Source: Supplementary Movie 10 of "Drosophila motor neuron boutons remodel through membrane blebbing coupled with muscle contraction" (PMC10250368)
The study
The authors film the neuromuscular junction of semi-dissected third-instar Drosophila larvae, where motor neurons contact body-wall muscle. Boutons are the round swellings of the nerve ending that hold synapses. The authors ask how wired neurons change their boutons, with and without stimulation, and what the cytoskeleton does meanwhile.

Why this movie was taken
It is a second example from an unstimulated (resting) preparation. Neurons express CD4-GFP (membrane) and Lifeact-Ruby (F-actin) under the pan-neuronal driver NSyb-Gal4. The same field is shown twice in grayscale: membrane on the left, F-actin on the right. Muscle is not labelled. Larvae were not anaesthetised, so the preparation can contract and the field can shift. Spinning-disk confocal, shown as maximum projections. The arrow marks the authors' site of interest. The printed clock runs from 00:00 to 08:55, read as min:s, which gives about 5 s per frame over 108 frames. No scale bar is visible.

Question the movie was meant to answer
Does the shape of the nerve ending change at the marked site at rest, and how does the F-actin signal there compare with the membrane signal over time?

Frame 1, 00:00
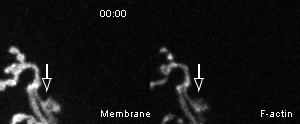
A motor neuron's terminal lies on a larval body-wall muscle, its axon splitting into branches that swell into boutons. When spikes arrive, calcium enters these boutons and vesicles release glutamate onto the muscle, which is unlabelled and so fills the dark space around the branches. Larval terminals are known to add boutons as the muscle grows, so a wired ending must still be able to reshape its surface.

CD4-GFP outlines the neuron's membrane and Lifeact-Ruby reports the F-actin that supports or pushes on it. Without stimulation, the movie asks whether the ending remodels spontaneously and how actin relates to it. If actin polymerisation drives an outgrowth, F-actin should be present at its tip from the start; if pressure inflates membrane weakly held by the cortex, as in blebs of other cells, membrane should emerge first, poor in actin.

At the start, the terminal is continuous: a neurite runs up to a bright junction, arches over and gives off short, beaded branches. F-actin follows most of this outline, unevenly, with strong spots in some beads. Just below the arrow lies a fainter, irregular swelling with a dimmer centre, probably a bouton partly out of focus, also containing F-actin. No distinct outgrowth is visible at the arrow tip yet.

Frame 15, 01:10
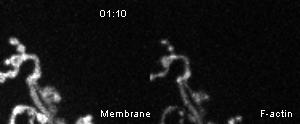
The bouton's surface is bulging and settling back within tens of seconds, without stimulation. Its membrane fills out toward the marked spot by 00:10, keeps only a low peak around 00:35-00:45, then swells again into a broad, rounded dome by 01:10. The neighbouring arch and beaded branches keep their shape while the whole terminal slides together, probably because the muscle moves, so the swelling is local to this bouton.

F-actin does not clearly follow the dome. Lifeact-Ruby stays mostly in an irregular patch deeper in the bouton, while CD4-GFP extends beyond it as a rounded front. That fits pressure pushing out membrane where the cortex holds it weakly, as in blebs of other cells, better than actin polymerisation pushing a tip. Pressure is not measured here, however, and Lifeact-Ruby is faint at this site, so a thin actin cortex could be missed. A change in the bouton's tilt or focus could also contribute to the apparent growth.

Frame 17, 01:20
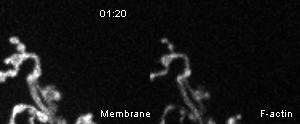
The bouton holds its overall form, but the membrane on its arrow-facing side stays unsettled. The broad dome drops to a low, faint peak by 01:15, and by 01:20 a dim cap has spread out again, while the bouton's dim centre and brighter outer lobe persist. The arch and parent neurite barely change, so any movement is local to this bouton.

F-actin stays concentrated in the bouton body, though weak Lifeact-Ruby signal also reaches toward the cap at 01:15 and 01:20. The bulge is therefore poor in F-actin rather than clearly free of it, which leaves room for a thin cortex.

Falling and returning in about 5 s each way is quick even for a bleb. In other cells blebs inflate within seconds but usually retract more slowly, as a new actin cortex assembles and contracts. A soft membrane shifting with fluid pressure is possible, but so is slight tilting or defocus from muscle movement, so this is not yet lasting outgrowth.

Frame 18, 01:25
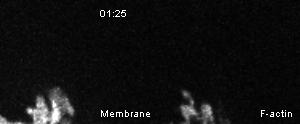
The muscle has most likely contracted, carrying the whole nerve terminal with it. Within 5 s the arch, parent neurite and beaded branches leave their places together, and only a compressed cluster of processes remains at the field's lower edge. That is far too fast and too collective for the neuron to be retracting branches. The terminal is anchored to the muscle surface, so it moves and probably folds or tilts as the fibre shortens. Muscle contraction normally follows glutamate release, so "unstimulated" need not mean silent here, although the trigger is not visible.

The marked bouton can no longer be identified with confidence. A broad, dim CD4-GFP region extends beyond the nearest Lifeact-Ruby signal, but motion during the stack, or between channels if they were taken in turn, could create this mismatch, so it is not evidence of an actin-free bleb. Such movement also strengthens the tilt or defocus explanation for the brief changes at 01:15-01:20.

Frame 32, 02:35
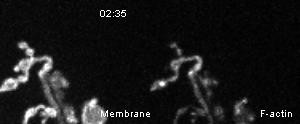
The muscle has probably relaxed and carried the terminal back. By 01:35 the arch, parent neurite and beaded branches have their earlier branch pattern again, so the neuron retracted nothing and stayed attached as the tissue shortened. The return is quick at first, then slows to a creep through 02:35, as expected of elastic tissue settling with viscous drag. Recovery is incomplete, though: the marked bouton now sits about a third closer to the bend of the arch than before. The drift brings another looped branch and a large bouton into the field.

The marked bouton is recognisable again as the dim swelling beside the neurite, and its membrane outline still varies. The cap nearly vanishes at 01:45, returns within 10 s as a narrower peak than the dome at 01:10, and then stays apart from a brief dip at 02:30, while nearby beads keep their form. Lifeact-Ruby remains a patchy inner signal with an outer spot and covers less area than CD4-GFP, so the edge is still relatively actin-poor. The quickest changes come while the tissue is shifting and the bouton is dim, so slight tilting remains possible. No separate new bouton has formed.

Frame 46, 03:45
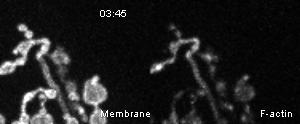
The marked bouton keeps its general shape while its F-actin reorganises. By 03:15 Lifeact-Ruby in the bouton is about twice its level of 02:30 and has condensed into one bright central spot with short extensions, while CD4-GFP there and Lifeact-Ruby in the arch barely change. Local assembly or gathering of actin therefore fits better than a general change of focus, though a slight tilt of the bouton remains possible. Its membrane settles from an uneven upper lobe into a blunt peak by 03:00, and this edge still reaches beyond the F-actin without clearly growing.

The whole terminal is carried along slowly with its branch pattern unchanged, and it speeds up slightly after 03:25 instead of settling; the cause is not visible, because muscle is unlabelled. A dark gap opens between the bouton and the bright neurite, leaving a thin, actin-containing process from the bouton to the foot of the arch, while a dimmer swelling beneath leads toward further beads. The bouton is therefore probably one link in a branch that leaves the arch and lies folded beside the neurite.

The large neighbouring bouton, now fully in view and joined by a thin neck to another, carries a small bud throughout. That bud contains F-actin, so a stable protrusion here can be actin-containing; when it formed is unknown.

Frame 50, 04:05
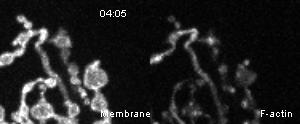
The tissue beneath the terminal is moving faster and carries the branches unequally. The large budded bouton now travels about three times as fast as before 03:30. Passive elastic settling should slow down, so renewed lengthening of the fibre or a shift of the preparation is likelier; the unequal travel shows that the tissue is at least partly deforming. The marked bouton and the large bouton move farther than the arch and its beads, so the marked bouton ends up level with the arch instead of below it. As this happens, the thin process joining it to the arch swings out from beside the neurite, which supports one folded branch that is opening.

The marked bouton itself changes modestly. From 03:50 its membrane shows a dim cap above the brighter body, still there at 04:05 after a dip at 03:55. Lifeact-Ruby stays brightest in the body and runs along the joining process, with only weak signal toward the cap, so the cap remains relatively actin-poor. Rotation of the bouton as its branch opens could tilt an existing lobe into view, so new growth is not established. The large bouton keeps its actin-containing bud.

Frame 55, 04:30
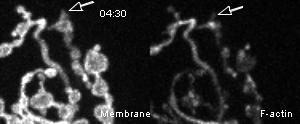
The marked bouton is now sending its dim membrane cap outward as a narrower protrusion. From 04:05 to 04:20 the cap stays low and uneven. By 04:25 it stands about a quarter taller, measured from the bouton's centre, with roughly twice the CD4-GFP in its outer part, and at 04:30 it is still a tapering projection on the bouton's outer side. The step takes about 5 s. The large bouton keeps its size and bud while the tissue drifts on, so simple stretching of the whole terminal does not explain the change.

Lifeact-Ruby remains brightest in the bouton body and along the process that joins it to the arch, with only a faint trace in the new projection. Membrane therefore leads and F-actin is sparse, again favouring pressure-driven outgrowth through weak cortex over an actin-packed tip. The tapered form is less typical of a bleb, and a thin actin layer could be missed.

The branches still shift unequally, so tilt may contribute. Two frames at the new length do not yet make a lasting new bouton.

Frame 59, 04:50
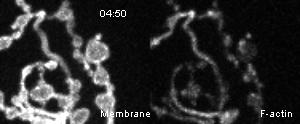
The marked bouton keeps its projection for at least 20 s instead of pulling it straight back, and F-actin now appears inside it. CD4-GFP shows a rounder, fainter cap at 04:35 and a tapered peak again by 04:40. At 04:50 a stalk still rises from the bouton body, with its end cut off by the field edge, so further lengthening or retraction cannot be judged.

Lifeact-Ruby in the outer part of the projection nearly doubles from its level at 04:10-04:20, and from about 04:40 it forms a discrete spot separated from the body by a dimmer stretch. CD4-GFP in the projection and Lifeact-Ruby in the body change much less, so a simple shift of focus explains this poorly. Membrane led and F-actin followed within about 25 s. In blebs of other cells an actin cortex likewise reforms inside after 10-30 s of expansion (PMC4632591), so the order fits a bleb. A single spot near the tip is not a resolved cortex, however, and a thin actin-based process brought into better view remains possible. The projection is still dimmer in F-actin than the bouton body.

The large bouton and its actin-containing bud hold their form. Beads beside the lower loop shift and overlap differently, probably because the branches still slide or tilt, so part of the projection's varying shape may share that cause.

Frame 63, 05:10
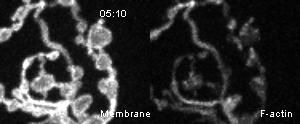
The tissue carries the terminal faster and moves most of the marked bouton out of the field, so this interval cannot show whether its projection grows or retracts. At 04:55 the cut-off base of the projection is still there and still holds a spot of Lifeact-Ruby. By 05:10 only the lower edge of the bouton remains, with F-actin present there.

The movement remains uneven. The large budded bouton and its chain travel clearly farther than the looped branch, so the branches shear past each other, probably because they lie on differently moving parts of the fibre. The lowest bouton in this chain goes from rounded to two-lobed by 05:05-05:10. CD4-GFP then shows an internal boundary, as expected if a bouton and an overlapping neurite are tilting apart, though a new lobe cannot be excluded.

The large bouton keeps its bud, with patchy Lifeact-Ruby in both. Sliding at this pace therefore does not strip off an existing actin-containing protrusion.

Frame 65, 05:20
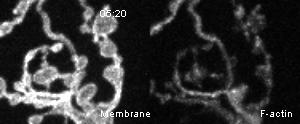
The tissue shifts quickly around 05:15-05:20, with a sideways step as well, and carries the marked bouton entirely out of the field, so the fate of its projection cannot be followed here. A weak muscle movement or a shift of the preparation would both fit. The remaining terminal keeps its branch pattern, although the large bouton's chain still moves farther than the loop. The same movement brings lower branches and beads into view; the neuron has not newly made them.

The lowest bouton in this chain loses the sharp internal boundary seen at 05:10. By 05:20, CD4-GFP shows one rounded swelling on the side of its neurite, which favours changing overlap or tilt over a dividing lobe. The elongated bouton by the loop also keeps its form.

Lifeact-Ruby runs as a fairly continuous band along the loop neurite but is patchy in the boutons, and it still reaches into the large bouton's bud. Probably actin is organised differently in neurite shafts and swellings. Actin-poor regions are therefore not unique to the marked bouton and do not by themselves signal outgrowth.

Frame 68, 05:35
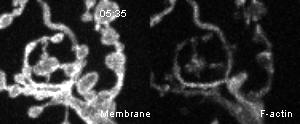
The terminal is still carried along without visibly remodelling. The chain with the large bouton continues to move farther than the loop, so the shear between branches persists, and the large bouton's bud is now leaving the field. The marked bouton remains out of view.

Inside the loop, a bouton stays joined to the surrounding neurites by fine processes that neither break nor shorten visibly, so the loop and its bouton are moving almost as one unit. A stalked bead and a thin process below have drifted into view rather than grown.

Lifeact-Ruby is less steady than membrane in the lowest bouton of the chain: a diffuse patch becomes a curved band along one edge by 05:30-05:35, while CD4-GFP keeps a rounded outline. F-actin may be rearranging beneath a stable membrane, but a slight change of focus or tilt could give the same pattern. The elongated bouton by the loop contains F-actin through much of its body, so boutons differ in actin content even at rest.

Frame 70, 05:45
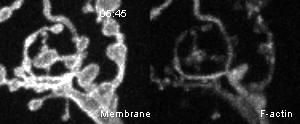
The terminal is mostly just being carried along: the loop, its inner bouton and their fine connections keep their form, while the large bouton's chain still travels slightly farther. The marked bouton remains out of view.

The drift now exposes the end of the thin process, a small bead on a slender stalk. Lifeact-Ruby is concentrated in this bead but barely detectable along the stalk, and the tip moves with the loop, so the process is neither growing nor retracting visibly. The larger stalked bead nearby has clear CD4-GFP but very little Lifeact-Ruby. Two stable protrusions of one terminal can therefore differ sharply in F-actin, so actin content alone does not reveal whether a protrusion is growing. Their ages and origins are unknown.

In the lowest bouton of the chain, the curved Lifeact-Ruby band is still present at 05:40 but becomes a diffuse patch by 05:45 under a rounded membrane. Rapid actin turnover is possible, but such brief switching makes slight focus changes at least as likely.

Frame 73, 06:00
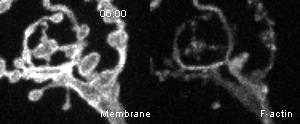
The terminal keeps its wiring while the tissue keeps shifting. The loop, elongated bouton and both stalked beads travel almost together, with the large bouton's chain slightly ahead. The marked bouton remains out of view.

The bouton inside the loop is the one place where shape may change. CD4-GFP shows a mostly smooth oval through 05:55, then at 06:00 a notched outline with a small lobe beside the thin process that joins it from above. Lifeact-Ruby stays patchy and does not clearly gather at the lobe. With only one frame, the process sliding over the bouton, or a slight tilt, explains this as well as membrane remodelling.

Two neurites run side by side along the loop's base, yet Lifeact-Ruby is strong mainly in the one nearer the loop's interior, so F-actin differs even between neighbouring shafts. Its band looks broken at 05:50 but is whole again by 05:55 beneath continuous membrane, so motion during imaging is likelier than actin disassembly. The small bead keeps its F-actin and the larger stalked bead stays poor in it, supporting a stable difference.

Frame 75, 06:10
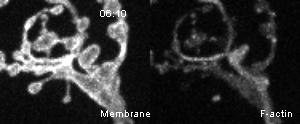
The terminal shows no lasting remodelling over these 10 s. The bouton inside the loop has lost the sharp notch and small lobe seen at 06:00: its upper side is already smoother at 06:05 and remains a blunt shoulder at 06:10, with its connecting processes intact. That favours a slight tilt or shifting overlap with the process above it over the start of a new bouton, although a brief membrane ripple would look similar. Lifeact-Ruby remains patchy in this bouton, with small spots along the process, and never gathers at the shoulder.

The drift continues, but the loop, both stalked beads and the large bouton's chain now move almost equally, so the shear between branches has nearly stopped here. Both stalked beads keep their length and their contrasting F-actin content, and the elongated bouton remains actin-rich. The marked bouton is still out of view, so this interval cannot say what became of its projection.

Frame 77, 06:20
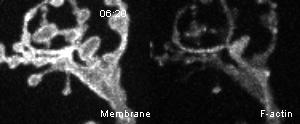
The terminal is still carried along almost as a unit: the loop, both stalked beads and the large bouton's chain advance by similar amounts, so the shear between branches has stayed low.

The bouton inside the loop again shows the only possible remodelling. Its CD4-GFP rim sharpens into an oval with a dim centre, and by 06:20 the blunt shoulder has become a small rounded lobe beside its upper process. A similar lobe came and went at 06:00-06:05. Recurrence suggests a real surface feature that tilt brings in and out of profile, though brief membrane bulging is possible. A small Lifeact-Ruby spot lies near the lobe at 06:20, but such spots shift around this bouton in every frame, so recruitment is not shown.

The larger bead's stalk carries a faint trace of Lifeact-Ruby while its head remains poor in it, roughly the reverse of the smaller, actin-rich bead. Neither changes length. The marked bouton remains out of view.

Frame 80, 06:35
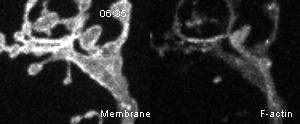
The terminal keeps its form while it is carried along. The loop, both stalked beads and the elongated bouton travel nearly together, though the elongated bouton pulls slightly away from the smaller bead, so the tissue is still lengthening a little.

The bouton inside the loop does not develop its small lobe into an outgrowth. CD4-GFP shows a notched upper side at 06:25, where the upper process attaches, then a blunt shoulder through 06:35. The sharp rim of the whole bouton also fades, while its fine connections persist. A change across the whole bouton points to tilt or defocus rather than local membrane bulging, weakening the 06:20 hint of recurring remodelling. Lifeact-Ruby gathers in a short strip on the side away from the shoulder at 06:25-06:35, so it does not build up where the lobe was.

The stalked beads keep their length and opposite F-actin content. A beaded branch now drifts in below with clear CD4-GFP but barely detectable Lifeact-Ruby, another case of membrane poor in F-actin without visible growth. The marked bouton remains out of view, so its fate is still unknown.

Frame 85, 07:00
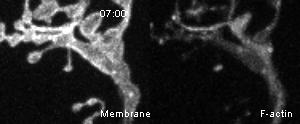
The terminal keeps its form as it is carried along, now at about half its speed of 06:10-06:30, with the loop, elongated bouton and both stalked beads moving almost as one unit. Neither stalk lengthens or shortens visibly over these 25 s. The smaller bead stays rich in Lifeact-Ruby and the larger one stays poor in it, so the contrast is stable and neither protrusion is visibly remodelling. The bouton inside the loop develops no lasting lobe before it starts leaving the field. More of the lower beaded branch drifts into view, still with little F-actin.

Inside the thick shared neurite, one bright CD4-GFP spot rides with the tissue. A second, seen from 06:45, lies closer to the branch junction by 06:55 even after allowing for the drift. It may be membrane cargo carried toward the boutons, which known fast axonal transport could do, but at 5 s per frame these could be different spots.

The marked bouton remains out of view.

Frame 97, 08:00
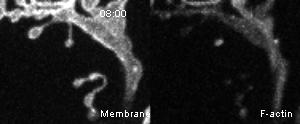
The terminal keeps its form over this minute. The smaller stalked bead shortens slightly at 07:40 but regains its length by 07:50, which suggests tilt rather than retraction. It stays rich in Lifeact-Ruby and the larger bead, with similar CD4-GFP, carries about a fifth as much, so these differing actin states last minutes without visible outgrowth.

The stalked beads, thick neurite and lower branch shift together at a nearly constant rate. Passive relaxation of the muscle should slow with time, so drift of the whole preparation is at least as likely here.

CD4-GFP spots in the thick neurite reappear near one place at 07:10, 07:30 and 07:50, farther from the junction than at 07:00. This weakens my earlier suggestion of cargo moving steadily toward the boutons; two-way traffic or spots entering and leaving focus fits better.

The lower beaded branch, now more exposed, has weak Lifeact-Ruby spots, the clearest in its lowest visible bead, so it is actin-poor rather than actin-free. The marked bouton remains out of view.

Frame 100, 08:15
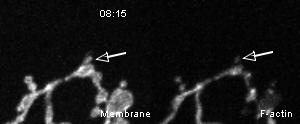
The motor neuron still bears a membrane projection at the arrowed site, now that this part of the terminal is back in view. The terminal jumps between 08:05 and 08:10 and reappears sharp and uncompressed, so re-centring by the operator is likelier than another contraction, although muscle movement is not excluded. The Lifeact-Ruby image at 08:05 already lacks neurites that CD4-GFP still shows, so the shift or refocusing probably began then. The budded large bouton beside the arch identifies the same region, but the site was lost for about three minutes, so continuous persistence of the earlier projection is not shown. The link from the arch to the marked bouton is now straight and about twice as long as at 04:55: slack has opened, the neurite has stretched, or both.

CD4-GFP shows only a faint haze above the bouton at 08:10, then a short, clearer stalk with a fainter tip at 08:15, while the bouton body changes little. Lifeact-Ruby forms a small spot near the projection's outer end in both frames, a fifth to a quarter as bright as in the bouton, with a dimmer gap between. Because this spot is already there at 08:10, a projection settling into focus is likelier than membrane newly extending ahead of F-actin.

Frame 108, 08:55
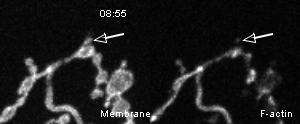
The marked bouton keeps its membrane projection to the end of the movie, for at least 40 s since 08:15, but does not enlarge it into a new bouton. CD4-GFP shows a broader stalk merging with the bouton at 08:20, a slightly shorter one through 08:40, a small knob at 08:50 and a stalk with a hazy tip at 08:55. Its length varies by only about a tenth with no trend, so the projection is either slightly flexible or shifting a little in focus. The paired beads across the arch and the large bouton's bud stay in place as the whole terminal drifts.

Lifeact-Ruby stays strongest in the bouton body, but the small spot near the projection's outer end persists in every frame. It is brightest at 08:20-08:25, about a third of the body's level, then somewhat dimmer, and a dimmer gap separates it from the body. F-actin is therefore sparse but present where the membrane projects, and it does not build up further. A bleb that has regained some cortex and stopped expanding would fit; so would a short process with actin at its tip. Neither pressure nor actin turnover was measured. Here, then, the ending holds a stable projection in which membrane outreaches most, but not all, of the F-actin.

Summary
The motor neuron's terminal is anchored to body-wall muscle, its boutons joined by thin neurites, so both tissue movement and the boutons' own surface changes alter its shape. From 00:10 to 01:20 the marked bouton's edge bulged and settled within seconds. A probable muscle contraction at 01:25 folded the terminal, which returned by 01:35 with its branches intact but the marked bouton closer to the arch. Between 02:30 and 03:15 F-actin in that bouton about doubled and condensed into a central spot while its membrane changed little. At 04:25 the bouton's dim cap lengthened within about 5 s into a projection, and by 04:40-04:55 an F-actin spot had appeared in it, as it left view. Between 05:20 and 08:05 other boutons and two stalked beads stayed essentially stable. The site returned at 08:10, after a jump probably made by the operator, and a projection with an F-actin spot persisted to 08:55 without net growth.

The marked bouton is one link in a branch that joins the arch to a chain of beads beside the large bouton. The terminal drifted unevenly throughout, faster after 03:50 and again around 05:20, which passive muscle relaxation alone does not explain; muscle was not labelled.

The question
Partly answered. The nerve ending's shape probably does change at the marked site at rest: CD4-GFP shows a bulge at 00:10-01:10, a projection from 04:25 to at least 04:55, and a stable one at 08:15-08:55. Lifeact-Ruby stays strongest in the bouton body. It is faint in the projection at 04:25, nearly doubles there by 04:50 as a discrete spot, and remains as a spot about a fifth to a third of the body's level at 08:10-08:55. Membrane therefore leads and some F-actin follows, the order expected of a bleb that regains cortex; in other cells the cortex reforms after 10-30 s of expansion (PMC4632591). Pressure was not measured, and a thin actin-tipped process is not excluded. Tilt, focus, the contraction and about three minutes out of view prevent a clear answer on growth and persistence, and one unstimulated site gives no frequency.

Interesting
1. The link between the arch and the marked bouton becomes straight and about twice as long between 04:55 and 08:10. Neurites may hold slack that spares synapses during movement, and tension might help draw out the projection. The lengthening is certain; whether slack unfolds, the neurite stretches or it tilts into view is not, and a role in outgrowth is a guess. Test: label muscle, stretch it in controlled steps, and compare with blocked contraction.

2. Two stable stalked beads differ in F-actin: from 06:00 to about 08:00 the smaller carries roughly five times the Lifeact-Ruby of the larger, with similar CD4-GFP. They could differ in age or synaptic maturity. The contrast is confident, its meaning unknown. Test: stain for active zones and postsynaptic Dlg, and measure actin turnover by photobleaching.

3. Lifeact-Ruby forms near-continuous bands in neurites but patches in boutons (05:20), and differs between adjacent neurites. Actin may be organised differently by compartment. I am moderately sure, since expression and depth could contribute. Test: super-resolution imaging with a second actin probe and a cytosolic reference.

